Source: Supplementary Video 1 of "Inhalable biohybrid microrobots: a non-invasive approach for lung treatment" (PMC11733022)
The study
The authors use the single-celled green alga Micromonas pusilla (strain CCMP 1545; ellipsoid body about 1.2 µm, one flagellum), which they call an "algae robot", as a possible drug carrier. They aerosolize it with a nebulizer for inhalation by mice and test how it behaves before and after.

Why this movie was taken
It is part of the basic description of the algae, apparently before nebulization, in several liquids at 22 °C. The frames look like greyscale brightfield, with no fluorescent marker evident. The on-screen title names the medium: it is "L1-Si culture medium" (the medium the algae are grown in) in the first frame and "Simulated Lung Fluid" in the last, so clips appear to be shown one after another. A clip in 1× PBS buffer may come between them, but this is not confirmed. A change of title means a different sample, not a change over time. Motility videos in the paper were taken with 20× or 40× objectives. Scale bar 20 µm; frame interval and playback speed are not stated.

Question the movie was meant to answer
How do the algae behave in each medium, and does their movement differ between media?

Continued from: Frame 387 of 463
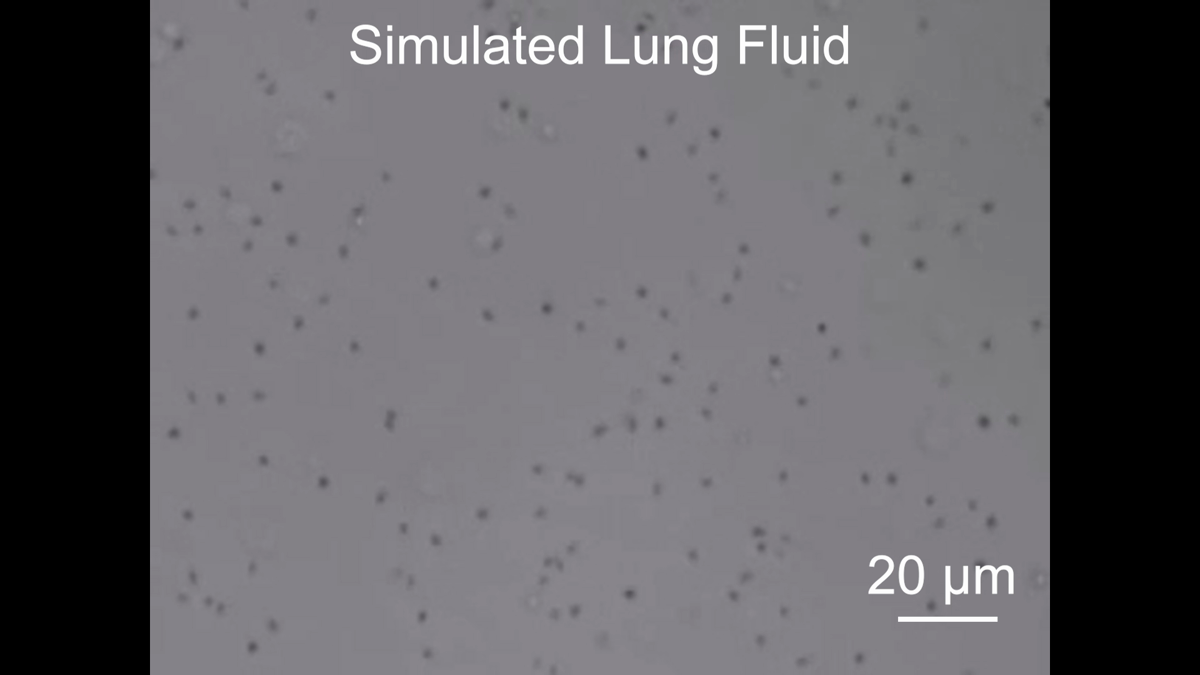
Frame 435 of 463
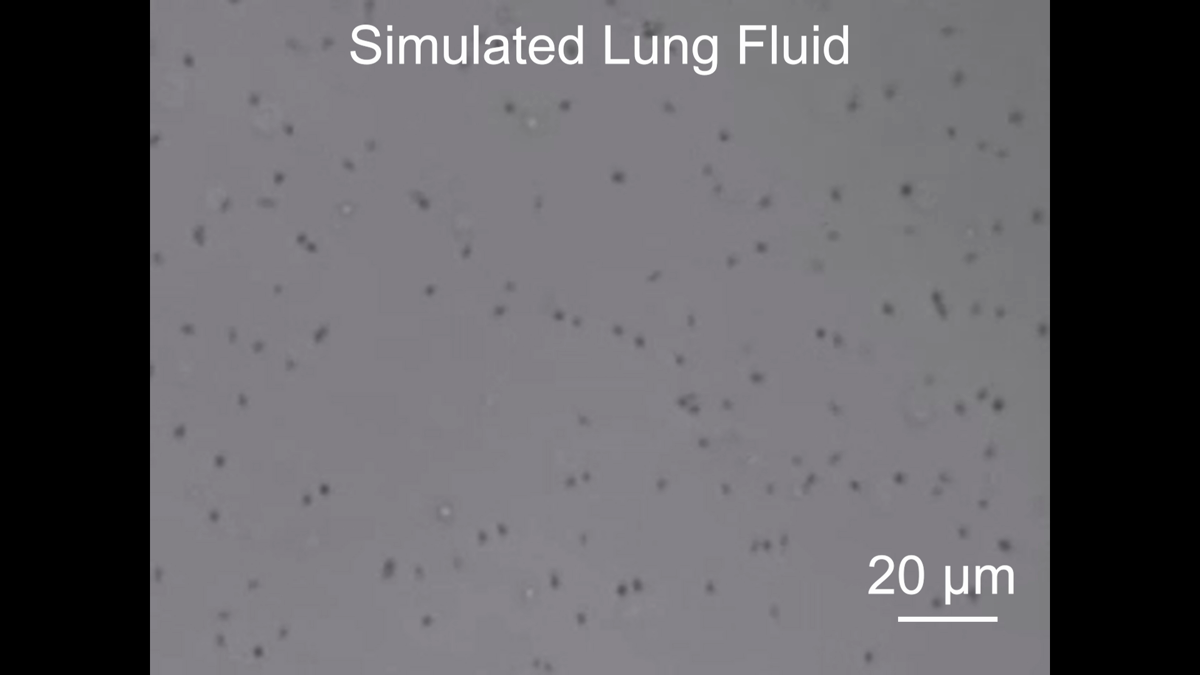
The algae in simulated lung fluid keep up their tight clockwise circling at an unchanged rate. Nearly eighty paths close full circles in this stretch, again about 5–8 µm across and 14 frames per turn, and circlers still move at about 1.35 µm per frame against 2.0 for straight swimmers. In the right half, one cell goes steadily round the fixed central dark cell on a ring about 7–8 µm across. Above it, another circles on a somewhat wider ring. Their positions advance smoothly round the ring, so neither is shuttling on a tether. Some neighbours that seemed to touch and leave a fixed cell are therefore one circling cell coming back. Turning in place keeps these swimmers near one spot, so a cell can swim hard and still explore little.

Attachment remains reversible: below the fixed central cell, a cell that had held its place for most of the clip leaves it and circles away. Other attached cells creep by about 1 µm, and one toward the right by about 4 µm, suggesting a loose hold on the glass. There is no visible slowing or clumping.

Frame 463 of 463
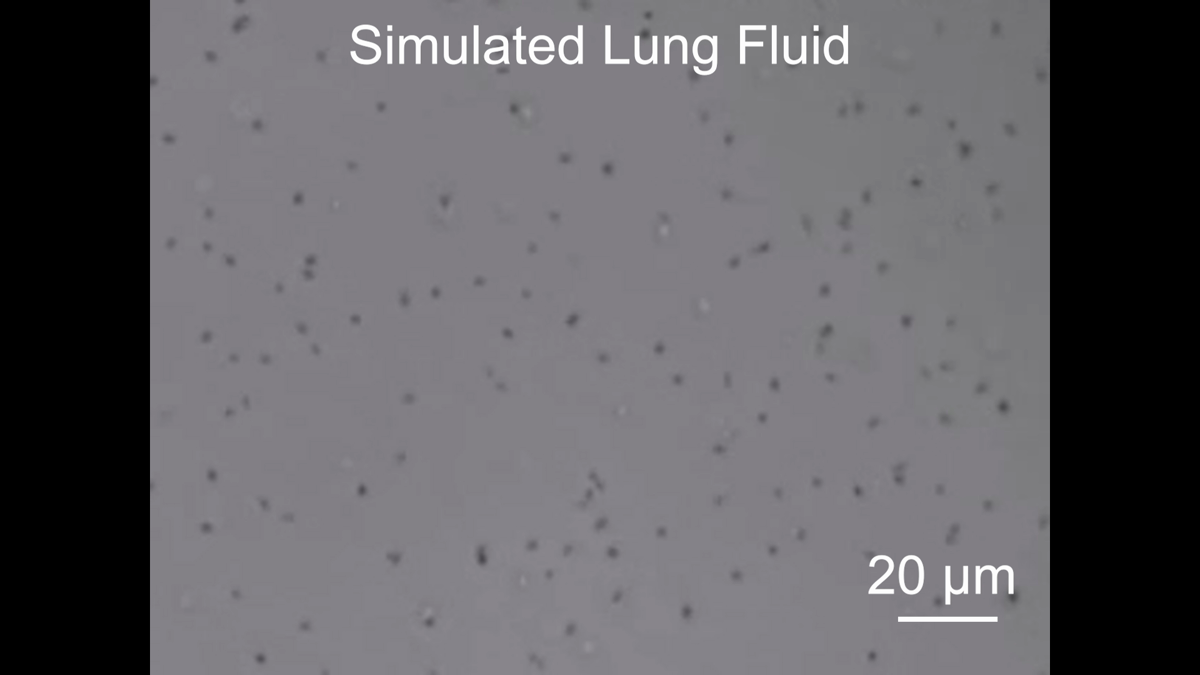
The algae in simulated lung fluid circle tightly to the end of the clip, so flagellar thrust persists there. Around fifty paths close at least one clockwise ring in this last short stretch, most 5–7 µm across and about 13 frames per turn. The dark lower-left cell visits the left, top, right and bottom of its ring in order, then starts round again. Others, one beside a fixed cell in the right half and one in the upper middle, do the same. The shared handedness in all three fluids suggests one common cause, probably the rotating flagellum and counter-rotating body beside the glass, that no medium has reversed.

Several attached cells stay put or creep slightly, and most free cells remain separate. Across the three clips, then, neither test fluid abolishes motility. What differs is the shape of the paths. L1-Si and PBS look alike, with wide rings and many straight runs, while lung fluid gives rings about half as wide and slower progress along them. Since PBS probably imposes a similar osmotic drop, low osmolarity alone is an unlikely reason. Dissolved ions or other solutes, crowding near the glass and focal height remain possible, and slower harm is not excluded.

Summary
*Micromonas pusilla* is a wall-less alga about 1.2 µm wide. Earlier work shows that it swims by rotating a flagellum, which needs ATP and a controlled internal ion balance. The movie shows three separate samples, so differences between them are not changes over time.

In L1-Si (frames 79–199) most cells swim at about 1.9 µm per movie frame, some nearly straight and many in circles around 15 µm across. In PBS (207–331) they do the same at about 2.1 µm per frame. In simulated lung fluid (339–463) most circle tightly, on rings of about 7 µm, at about 1.4 µm per frame. Nearly 250 tracked paths close a full circle, and all run clockwise as displayed. A minority of cells sit on the glass, and a few attach or let go.

Thrust therefore persists in all three fluids, without visible mass lysis, lasting clumping or progressive immobilisation. The flagella and their energy supply were inferred, not seen.

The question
The algae stay dispersed and swim in every medium: frames 79–199 for L1-Si, 207–331 for PBS and 339–463 for lung fluid. Neither test fluid visibly abolishes motility.

Their movement does differ. L1-Si and PBS are alike: under half the swimming time is tightly curved, and repeatedly circling cells trace rings of about 14–15 µm. In lung fluid three quarters is tightly curved and rings are half as wide. Circlers there are slower, about 1.35 µm per frame against 1.8 in L1-Si and 2.0 in PBS, but straight swimmers make about 2.0, close to the 1.9 in L1-Si, so the motor is not generally weakened. At 30 frames per second, inferred from another of the paper's movies, overall speeds would be about 55, 64 and 43 µm/s; 58.5 µm/s is listed for this species (PMC6634970). Ring size does not depend on that assumption. One field per medium, at unknown height above the glass, cannot prove that the fluid is the cause.

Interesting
First, circling has one handedness in all three fluids. *E. coli* circles near solid surfaces because flagellum and body rotate oppositely (PMC4438609), and *Micromonas* may do likewise. I am confident of the shared handedness, but its absolute sense could be mirrored by the optics. Imaging at the upper and lower glass would test it: surface-driven circling should reverse between them when viewed from the same side, while a lopsided flagellar drive need not.

Second, the tight circles in lung fluid could reflect cells swimming closer to the glass. Because PBS does not cause them, low osmolarity alone is an unlikely reason. Measuring ring size against height in each fluid, with ions and other solutes added one at a time, would separate medium from focal plane.

Third, attachment is reversible in both directions. In PBS and lung fluid, cells that had been still swam off (near frames 303, 318, 377 and 418), and in lung fluid two swimmers stopped (near frames 370–380). Some apparent jitterers were turning in loops only 1–3 µm across. Resting is thus not the same as dead; a viability dye and non-stick coatings would show how many still cells could swim.

